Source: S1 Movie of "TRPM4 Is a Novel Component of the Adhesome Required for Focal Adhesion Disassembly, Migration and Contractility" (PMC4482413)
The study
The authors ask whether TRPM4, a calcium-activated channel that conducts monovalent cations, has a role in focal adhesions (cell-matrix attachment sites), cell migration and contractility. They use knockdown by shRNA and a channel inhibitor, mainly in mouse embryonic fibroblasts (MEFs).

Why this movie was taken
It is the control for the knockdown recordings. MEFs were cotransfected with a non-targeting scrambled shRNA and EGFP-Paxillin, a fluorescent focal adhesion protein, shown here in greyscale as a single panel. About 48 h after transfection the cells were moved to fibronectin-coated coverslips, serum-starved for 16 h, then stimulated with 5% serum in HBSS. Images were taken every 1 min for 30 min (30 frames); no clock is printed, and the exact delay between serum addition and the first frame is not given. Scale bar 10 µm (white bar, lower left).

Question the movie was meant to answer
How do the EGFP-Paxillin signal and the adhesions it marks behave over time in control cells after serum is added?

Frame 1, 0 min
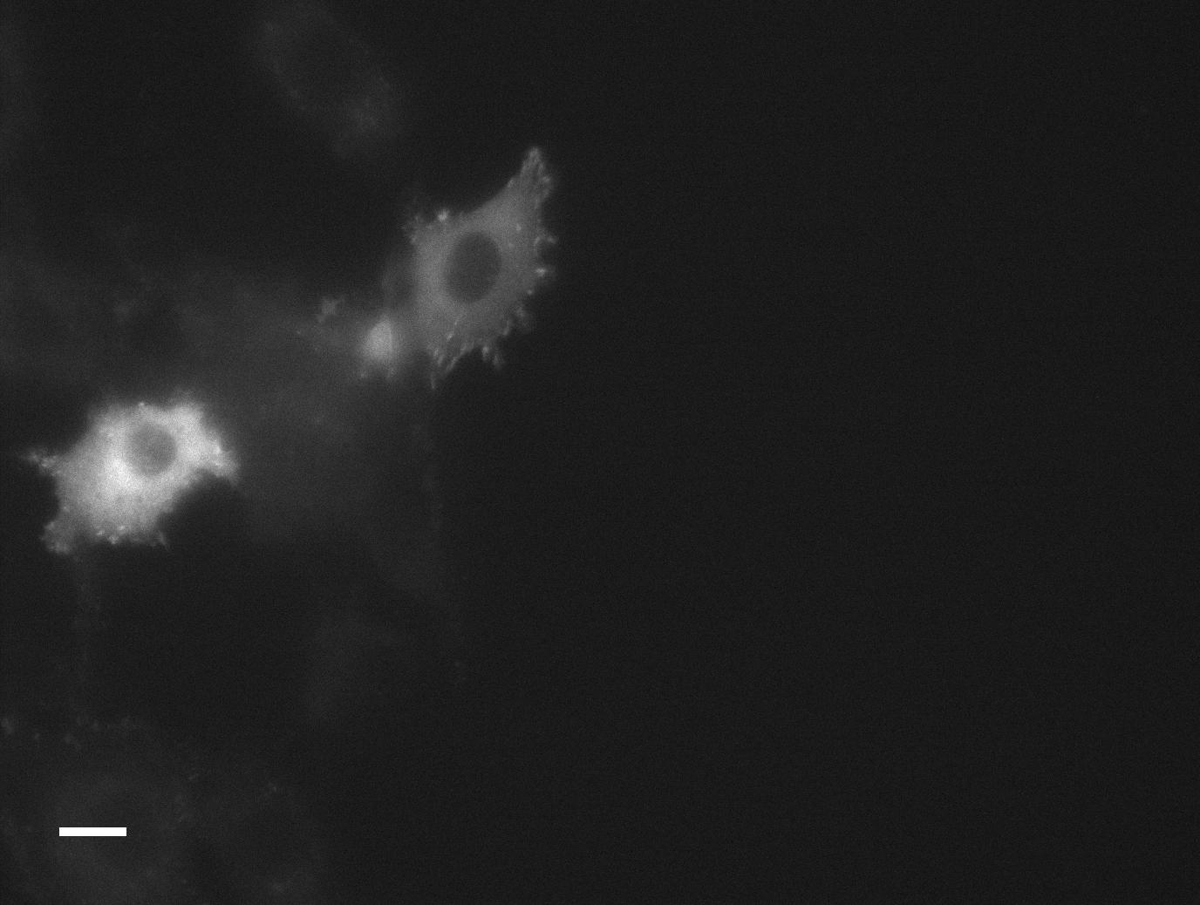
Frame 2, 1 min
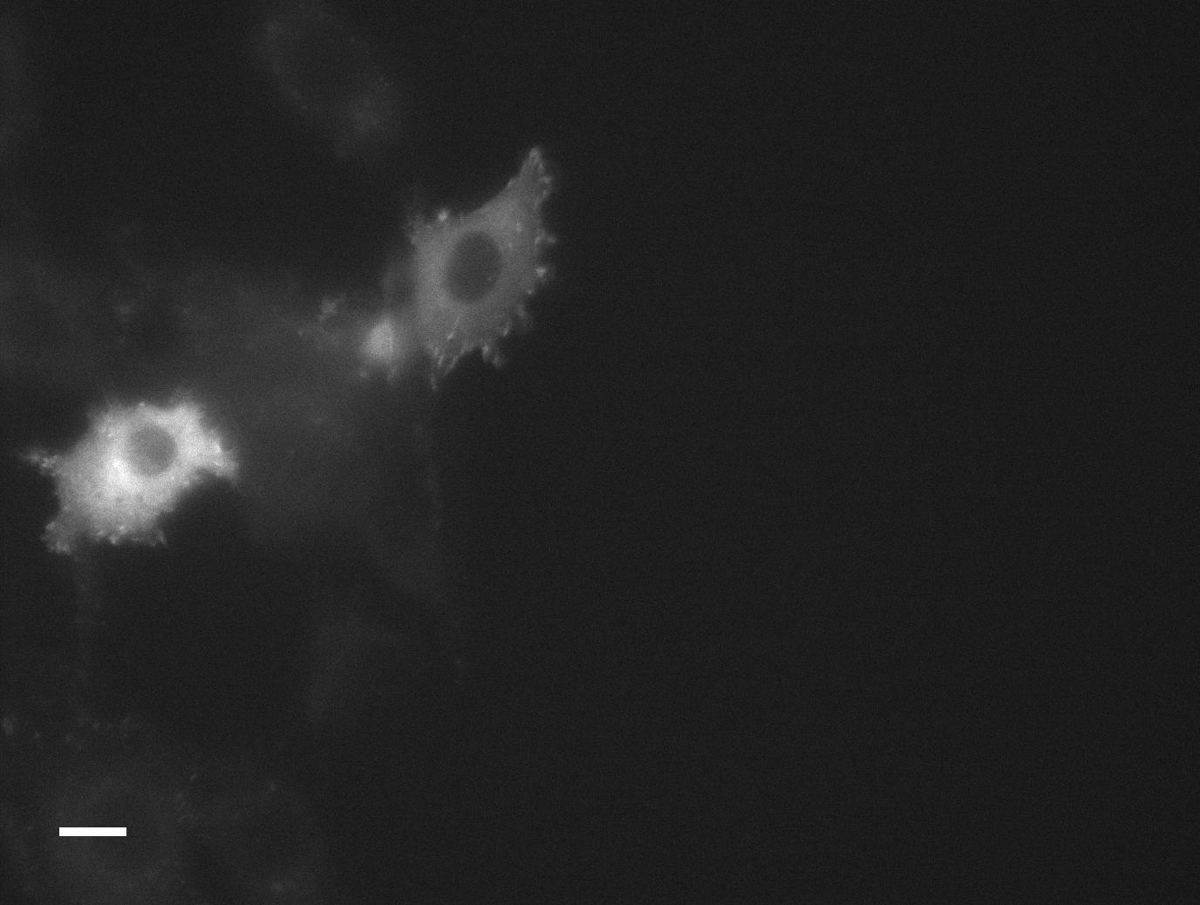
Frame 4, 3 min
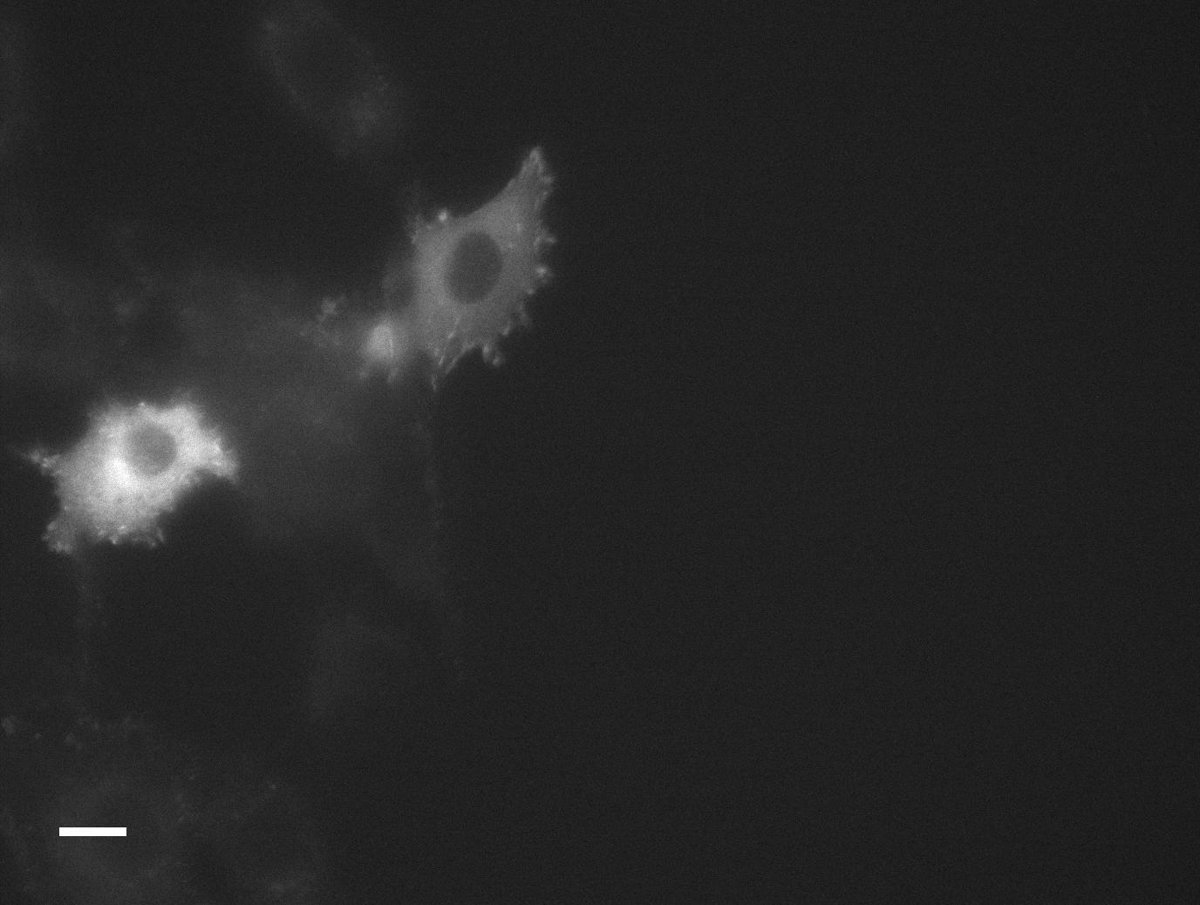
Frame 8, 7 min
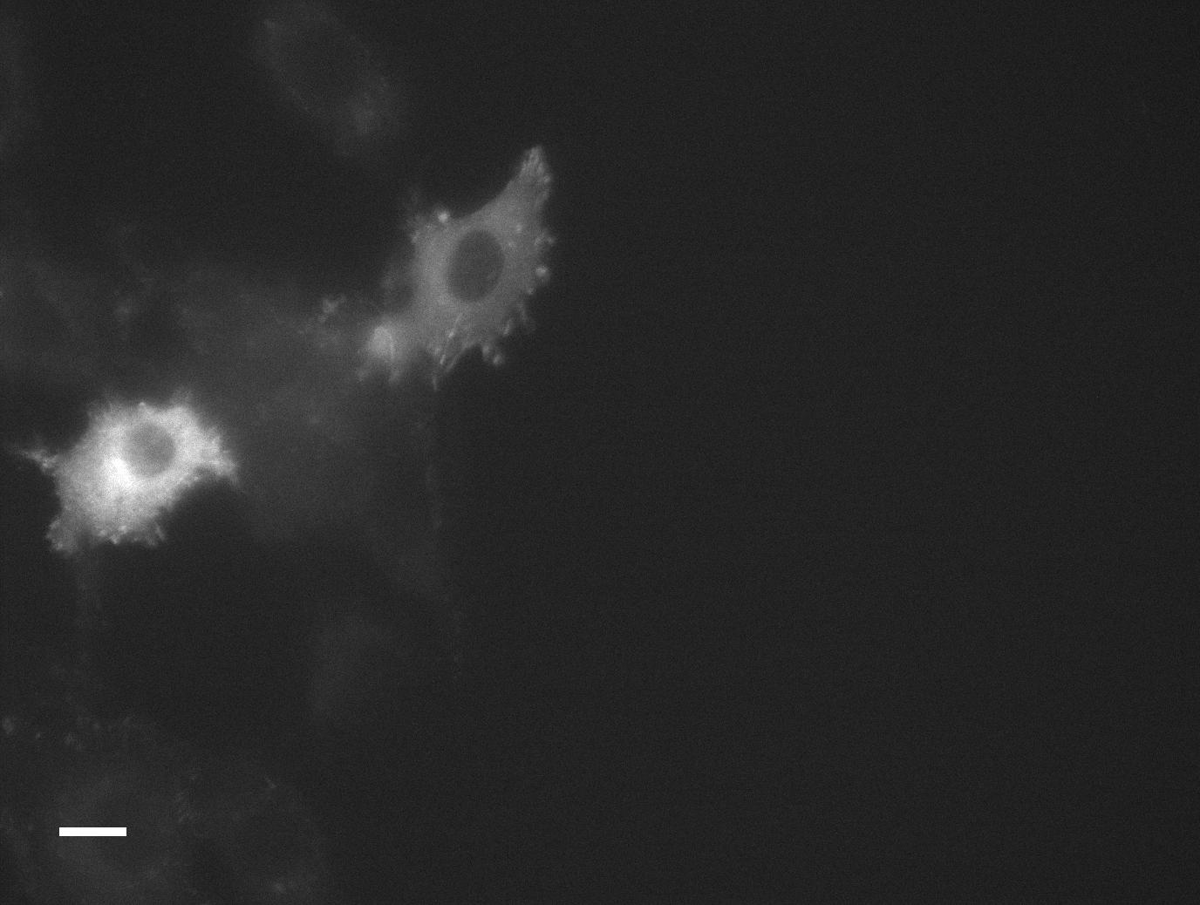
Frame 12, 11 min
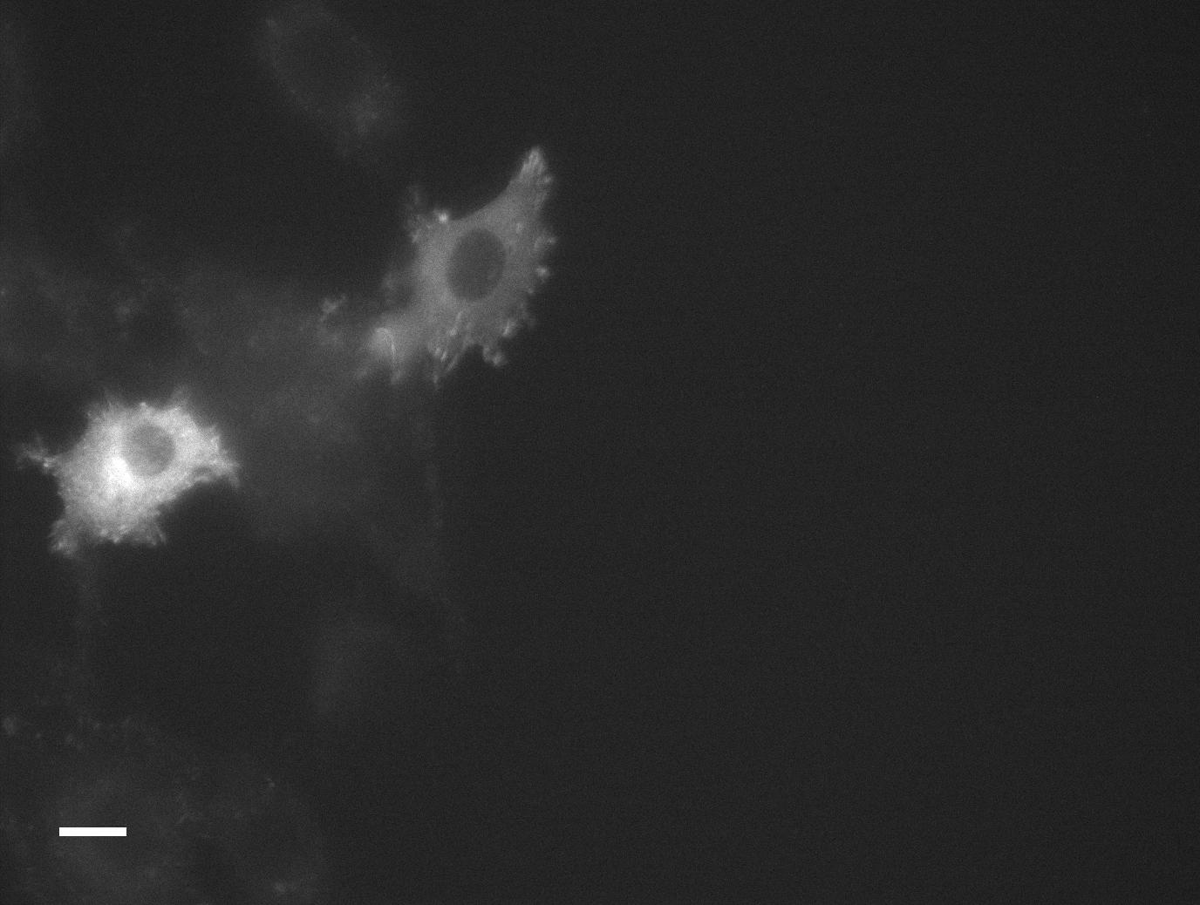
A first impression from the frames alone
A thick paxillin-rich lobe flattens while a curved streak inside it emerges, straightens and lengthens outward. Seen: at the start the lobe is a compact bright mound. Its diffuse signal falls, mostly between about 7 and 20 min. A curved line inside it becomes distinct, then looks straighter and joins the row of lower-edge streaks. Known: new adhesions usually begin as dots under a thin lamellipodium and elongate under tension. Inference: this one seems to start as an arc inside a thick lobe, so it could be a membrane fold or ruffle seam that becomes an adhesion as the lobe collapses onto fibronectin, or an existing adhesion that is unmasked and then pulled straight. The soluble pool may also drain back into the cell body as the lobe thins.

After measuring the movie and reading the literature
A bulging cell lobe flattens beside a line
In one serum-stimulated fibroblast, a bright bulge dims to about half over 20 minutes while a sharp line of adhesion protein, already at its rim, brightens, and a separate spot below it grows and moves outward.

What could not be tested comes first: the movie has no depth information, so nothing shows whether the line touches the substrate, and there is no serum-free control for the cause.

A starved fibroblast given serum often ruffles and respreads. Here the dimmer cell starts with a bright, thick-looking lobe about 5 µm across. Its mean brightness falls from 102 to 57, half of the drop by about 11 min. The cell as a whole loses no signal, although its total is known only to about 10% because it depends on the background chosen. Blurring the last frame does not recreate the lobe. The likely reading is that the lobe flattens and its cytoplasm spreads. The route is not shown: the neighbouring strip gains only about a fifth of the loss. All 4 bright transfected cells in the two movies have a thick region that dims by 39% or more, including both knockdown cells, so this is common and not special to control cells.

The line was partly misdescribed. Its vertical limb is there in the first frame as the lobe's sharp right border, already narrow and straight to about 0.1 µm. It does not straighten; the bend is at the top and ends as an inverted L. It does brighten: the middle doubles in ten minutes and the lower part triples by the end, but the upper part stays flat. A constant artificial line is read back as constant, so clearing haze is not the whole answer. The gain is not unique: 3 of 46 other bright points in this cell and 16 of 53 in the brighter cell also at least double, mostly late, against 0 of 38 in faint cells. The line is early, 1.9-fold at 10 min against a median of 1.03. Cell-wide strengthening may explain part of it, and a small focus change is not excluded.

The outward lengthening belongs to a separate spot, present from the start below a gap. It grows from 2.4 to 3.4 µm and its tip moves about 1.7 µm.

A persistent, brightening rim line occurs in 1 of 4 cells. In one knockdown cell a ring-shaped lobe closes and fades; in the other, streaks become visible in a thinning tail with little change in contrast, which fits unmasking.

The paper gives adhesion rates and spreading but not this event. The nearest work opened reports paxillin adhesions appearing as lamellipodial activity settles. Bright paxillin protrusions can also lie off the substrate. I call this a single, modest example of known respreading; true conversion of a rim into an adhesion is possible but unlikely to be demonstrated by it.

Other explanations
1. Static adhesion only unmasked. For: line and spot exist in frame 1; upper part flat. Against: middle and lower parts rise 2-3 fold and a constant line reads as constant. 15%.
2. Focus change. For: nuclear edges slightly sharper; other streaks rise in both transfected cells, 3 of 46 and 16 of 53 two-fold. Against: line sharp from frame 1; blurring the last frame (sigma 10 px) gives a lobe mean of 56, not 102 (a 2D blur, not a true optical model); faint cells 0 of 38 two-fold. 10% as main cause; a small share is possible.
3. Fold or ruffle rim that becomes an adhesion. For: line is the lobe's rim. Against: 1 of 4 cells; the S2 ring fades; no depth marker. Conversion untested; 15%.
4. Edge of the overlapping faint neighbour. For: lobe lies over faint cell signal. Against: neighbour signal only about 25 units; its visible right edge is some 40 px away by eye. 10%.
5. Bleaching or loss of a fragment. Against: cell total does not fall with any background tested (0 to +9%, or -0.6%). Under 5%.
6. Cell-wide strengthening of adhesions after serum, with the line as one example. For: late rise of other streaks. Against: the line rises early (x1.9 at 10 min versus median 1.03). Overlaps with the best reading; 35% as the reason for its gain.

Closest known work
Nearest: PMC3459943 (opened, passages): paxillin-DsRed in gastric carcinoma cells after EGF. Same: new paxillin adhesions appear at the periphery as lamellipodial activity subsides and stable lamella forms. Differs: other cell and stimulus; ruffles there lack adhesions; no rim line in the passages read. Left as new: one line at a sinking lobe's rim that brightens along its existing length, in one cell.
PMC4167701 (opened, passages): fibroblast filopodial integrin adhesions elongate when overrun by the lamellipodium. Same: pre-existing adhesion grows with local membrane movement. Differs: filopodial shafts, no thick lobe.
PMC3206032 (opened, passages): paxillin-containing ventral actin-wave adhesions, also in MEFs. Differs: travelling waves; this line shifts only 0.6 µm.
PMC3460167 (opened, passages): GFP-paxillin in ATP-induced protrusions, rarely seen in TIRF. Shows bright paxillin bodies need not touch the substrate. Differs: short-lived aggregates.
PMC5481797 (abstract only): circular dorsal ruffles collapse and close, like the S2 ring. PMC10567576 (abstract only): curved adhesions on fibres.

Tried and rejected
Rejected: bleaching (no cell-wide loss); defocus as sole cause; fitting artefact (injected line); straightening; one continuous lengthening streak. My own claim that cell signal is constant within 1% was narrowed: it varies from -0.6 to +8.9% with the background chosen, and the S2 lower cell rises from 3478 to 3812. The late line at the advancing S2 edge is patchy (3-18 units) and was not counted. S2 tail streaks are visible but their contrast changes little, so they support unmasking, not growth. Numbers in the peak-ratio control include some peaks of noise or haze.

